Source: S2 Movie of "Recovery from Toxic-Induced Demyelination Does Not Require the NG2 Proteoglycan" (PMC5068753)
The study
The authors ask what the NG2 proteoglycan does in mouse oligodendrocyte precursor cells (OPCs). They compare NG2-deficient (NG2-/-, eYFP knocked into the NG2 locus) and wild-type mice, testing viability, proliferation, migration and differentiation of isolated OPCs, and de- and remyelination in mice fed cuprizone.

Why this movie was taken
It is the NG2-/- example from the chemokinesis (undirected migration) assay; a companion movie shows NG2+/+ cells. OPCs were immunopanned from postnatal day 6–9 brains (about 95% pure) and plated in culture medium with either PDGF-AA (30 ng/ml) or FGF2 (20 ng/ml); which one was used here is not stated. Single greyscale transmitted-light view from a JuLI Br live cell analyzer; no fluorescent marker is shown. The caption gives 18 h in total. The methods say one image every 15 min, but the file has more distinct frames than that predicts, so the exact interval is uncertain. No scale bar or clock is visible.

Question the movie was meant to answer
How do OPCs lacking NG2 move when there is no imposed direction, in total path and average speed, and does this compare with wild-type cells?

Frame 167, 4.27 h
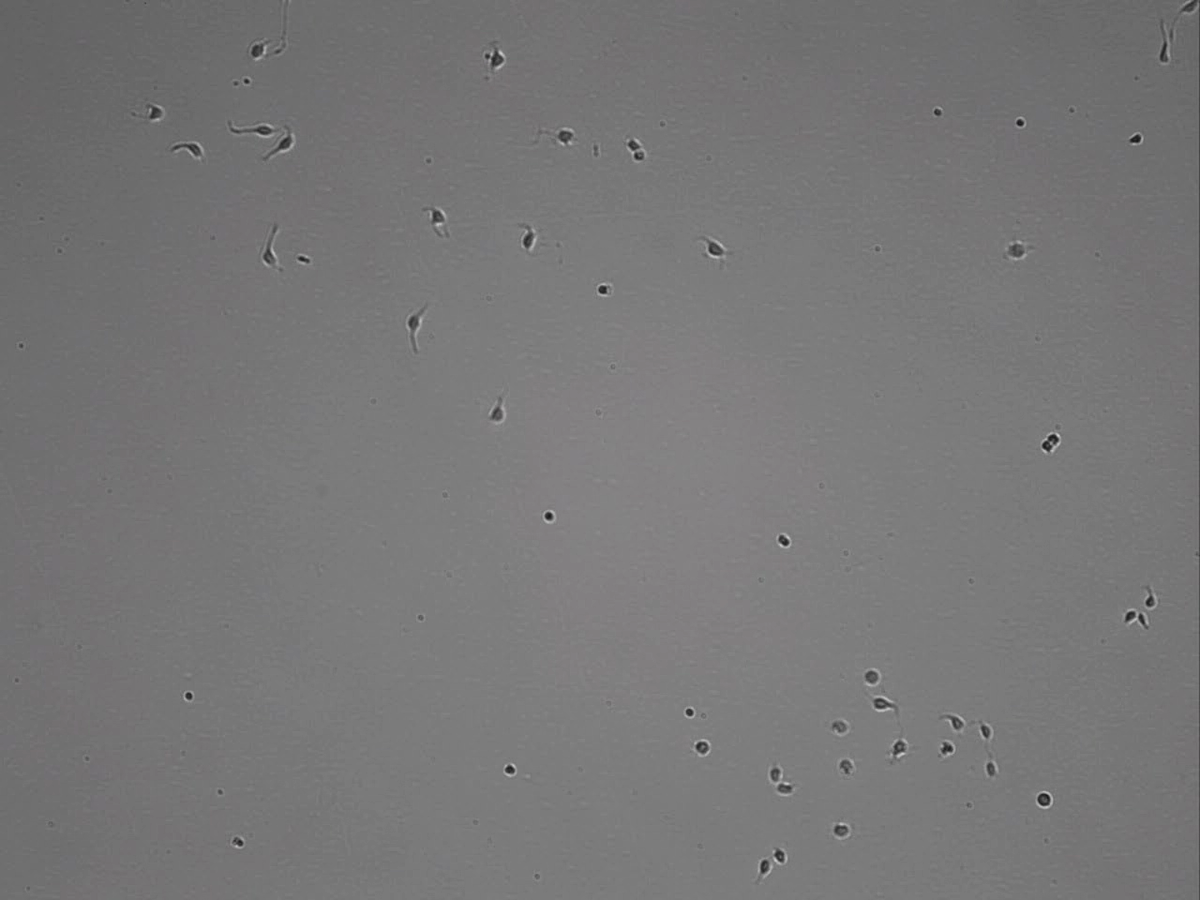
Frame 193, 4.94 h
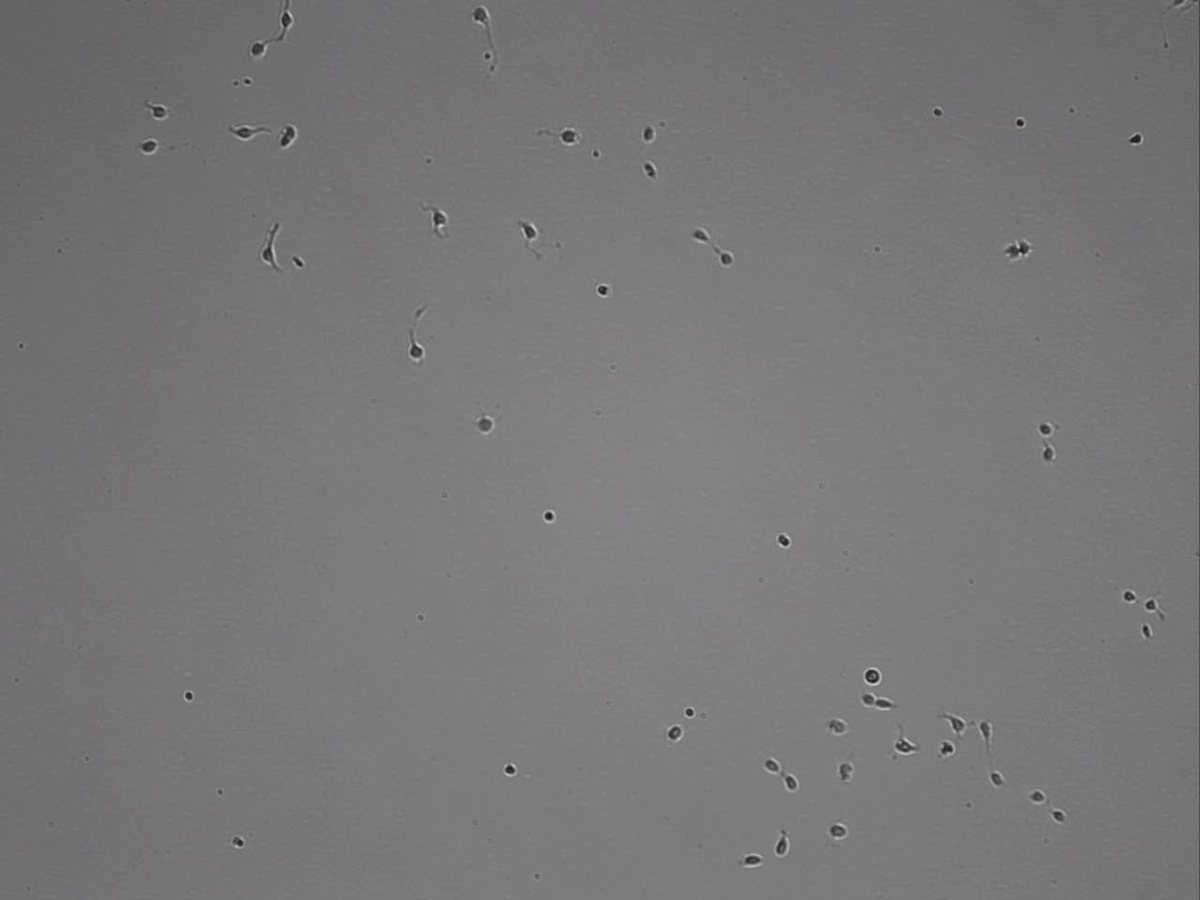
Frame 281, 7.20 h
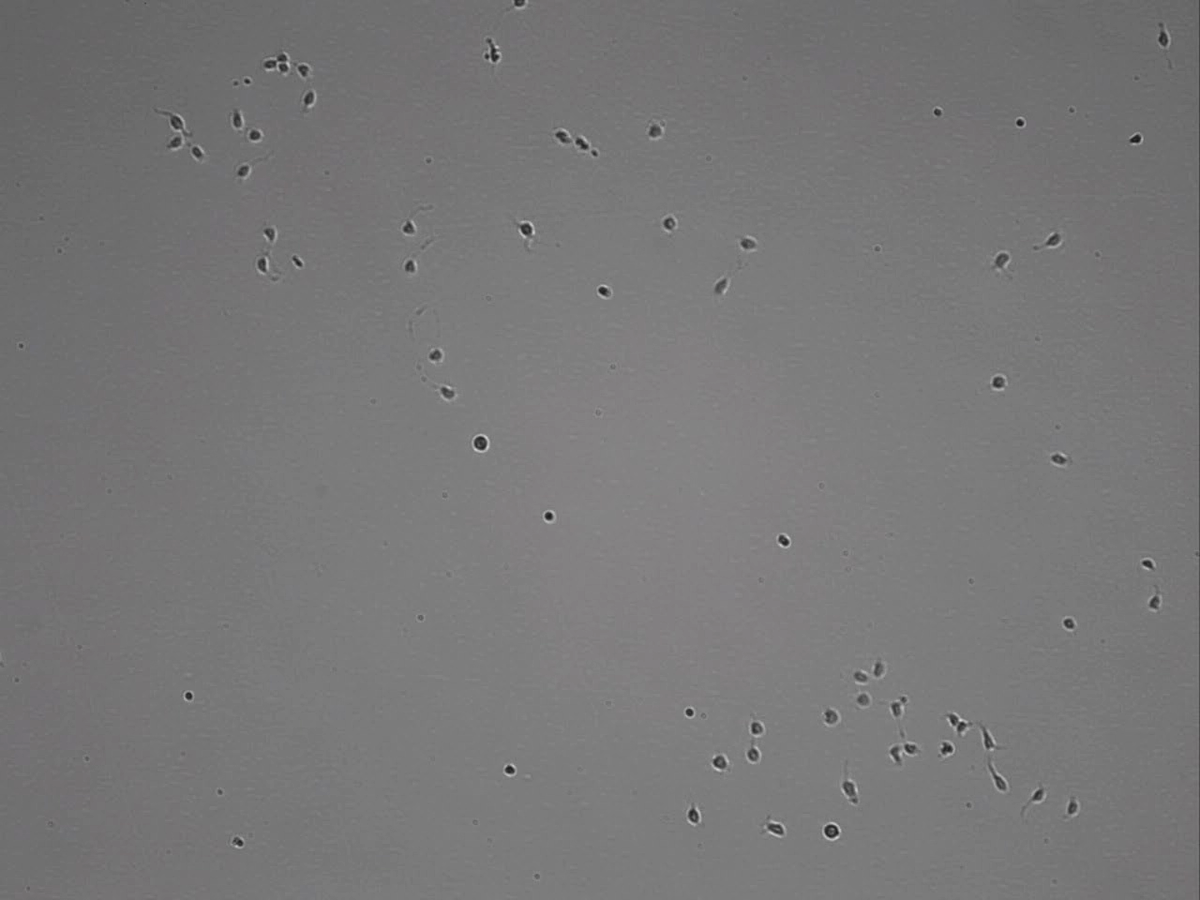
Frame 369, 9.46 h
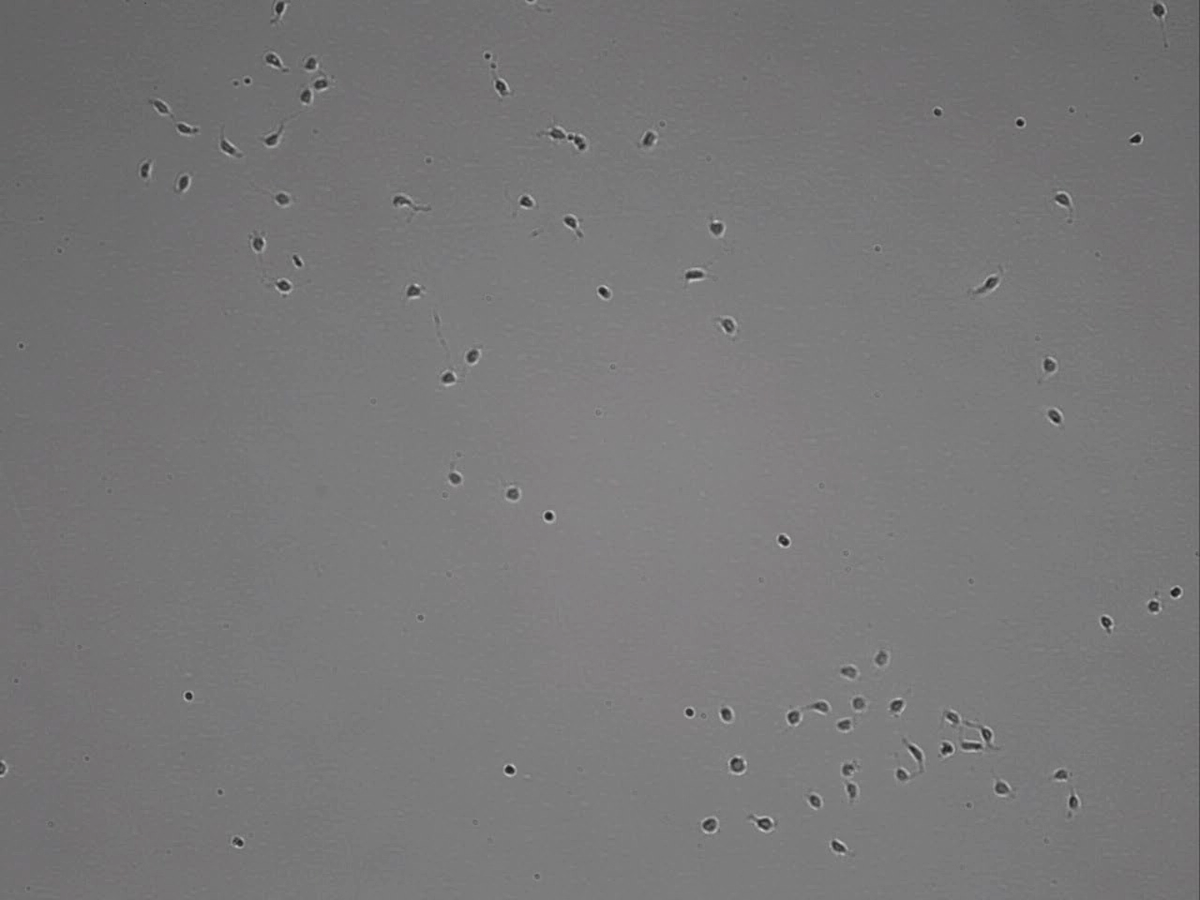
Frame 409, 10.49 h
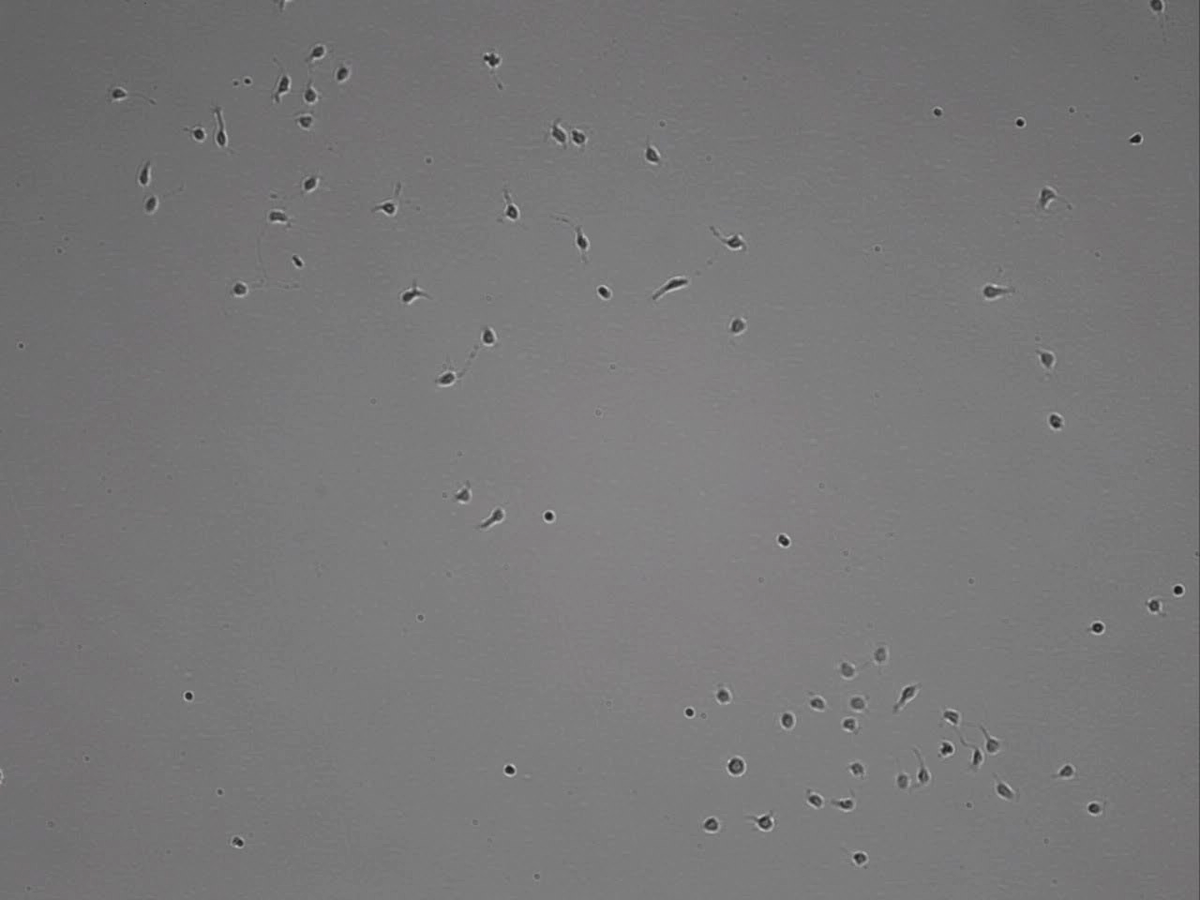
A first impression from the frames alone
A cell whose first furrow relaxed may be the mother of the cell that later divided three ways. Seen: at about 4.1-4.9 h an isolated sphere pinches into two, relaxes to one full-sized sphere, then furrows on a new axis and separates. Its two daughters stay in a sparse area. Matched by position through the contact sheets (about every 20 frames), one leads to a dark sphere near 15.9 h that is my best candidate for the second three-way division; its sister divides into two about one label hour later. The notes treated these as unrelated events. Inference: an abnormal first division could leave extra centrosomes or an altered chromosome number, making the next spindle multipolar. This would be a two-generation mitotic defect. The link depends on coarse sampling, and which cell made three is inferred from the sheets and the earlier note.

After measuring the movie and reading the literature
Relaxed-furrow cell's daughter later divided into three
One cell whose first division furrow let go and then re-formed did have a daughter that split into three, but this is a single family, other cells with reopened furrows had daughters that divided into two, and a causal link is not shown.

The cause proposed for this family, inherited centrosome or chromosome errors, cannot be tested without labels, and the outcome test that can be run shows no significant link. What is seen is the lineage. The first reader guessed that a cell whose furrow let go at about 4.3 h was the mother of a later three-way divider, and the pixels confirm it. An isolated NG2-deficient precursor pinches into two at frame 167, is one round body of unchanged area at 171-177, then furrows on a turned axis and separates by 183-187. Following its daughters by eye and by back-tracking with no ambiguous step leads to two divisions. One gives three bodies, still three cells at the end; the other gives two.

Is letting go unusual? No. By eye 10 of 39 scored divisions in this movie did so, eight of them completed two-way divisions. An automatic rule gives 12 of 39 but makes mistakes in both directions.

What do such mothers produce? Here two of them have four finished daughter divisions, one three-way; a second showed a brief third lobe but ended as two cells. Ordinary mothers have eight, none three-way (p = 0.33). With the wild-type movie added, it is 1 of 6 against 0 of 14 (p = 0.30). The one clear wild-type relaxer had two daughters that each divided into two. This does not separate a weak effect from chance.

Was the three-way divider oversized, as a cell with doubled chromosomes should be? Its sphere covers 137 pixels, beside a median of 136. The same sphere enlarged to twice the volume would read 221, and no dark sphere in either movie exceeds 177. One extra centrosome or a lost chromosome would leave size unchanged.

Both three-way divisions here closed up at least partly before separating, which fits unstable furrows (inference). Clear reopening looks rarer in wild type by eye (10/39 against 1/26, p = 0.04), but not by the automatic rule (12/39 against 4/26, p = 0.24). With one field each and no blinding, I make no genotype claim.

The source paper's passages and Fig 1 report movement, viability and proliferation, not division shape. Failed cytokinesis followed by multipolar division is known, as are three-daughter divisions with re-merging. No OPC match turned up. What remains new is one family in primary precursors. Back-tracking many three-way dividers with labelled centrosomes would decide the cause.

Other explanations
A. Two-generation mitotic defect (the first reader's idea), about 12%. For: secure lineage; sister #31 partly relaxed; third lobe in #25. Against: 1/4 vs 0/8 is not significant; normal size of #32; the other three finished daughters of NG2-/- relaxers and both daughters of the NG2+/+ relaxer ended as two cells. A single extra centrosome or missegregated chromosome would not change size and is untested.
B. Shared family or whole-cell liability (weak adhesion, unstable cortex or stress) with nothing passed on by the first failure, about 10%. For: #0 closed back to aspect ratio 1.12 at frame 141 and then separated, and #32 partly closed. Against: reopening occurs across unrelated families.
C. Tracking error, under 2%.
D. Overlap or bleb counted as a third daughter of #32, under 5%: a single isolated sphere gives three comparable bodies that last to frame 701. This rival does fit #25 and the small fragments of #12 and #28.
E. NG2-specific effect, a side question and unproven. By eye 10/39 vs 1/26, p = 0.04; completed two-way only 8/36 vs 1/25, p = 0.07; automatic rule 12/39 vs 4/26, p = 0.24, with miscounts in both movies. One field per genotype, related cells, post hoc, not blind, lower contrast in NG2+/+.

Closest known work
Nearest, passages opened: PMC4891019, RPE-1 and LC-HK2 cells given chrysotile fibres. Time-lapse shows cytokinesis regression making bi- or multinucleated cells that later divide multipolarly, including three-way divisions with partial re-fusion. Same: abnormal cytokinesis followed by a later multi-daughter division. Differs: there regression was lasting; here the furrow re-formed and gave two cells of normal size. Left as new: one such family in primary mouse OPCs, without causal proof.
PMC3382600 (passages opened): confinement gives tri-daughter divisions with re-fusion, also in consecutive cycles; under 1% in unconfined controls. Differs: confinement and cell type.
PMC3208627 (passages opened): induced tetraploid cells, including p53-/- MEFs, often divide multipolarly. Differs: drug-induced binucleates.
PMC6721694 and PMC13325660 (search abstracts only): heat-induced and spontaneous multipolar mitosis in cancer cells.
PMC6104045 (search abstract only): asymmetric OPC division and NG2; no furrow reopening or three-way division in the abstract.
Searches aimed at OPCs returned no matching report.

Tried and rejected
Tracking swap: rejected. Drift, duplicates, splicing: not the cause. Oversized three-way cell: not seen, with an enlarged-sphere control that reads 221 px. That control also showed that the sphere template behind the division list would miss a double-volume sphere, so a separate size scan was run; it found none in either movie, largest 177 px. Genotype difference: depends on the scoring rule; a first version without an area condition counted departing single daughters in NG2+/+ as relaxed. NG2+/+ #16 and #9 as three-way: rejected or ambiguous, a neighbour lies against the pair; #8 ends as two. NG2-/- #25 as three-way: rejected, two cells by 681-701. Ancestry of #0: not testable, present undivided from frame 21. Two of its three daughters became small, dark and immobile; the third did not divide by the end. Divisions without a detected dark sphere may be missing from the lists.

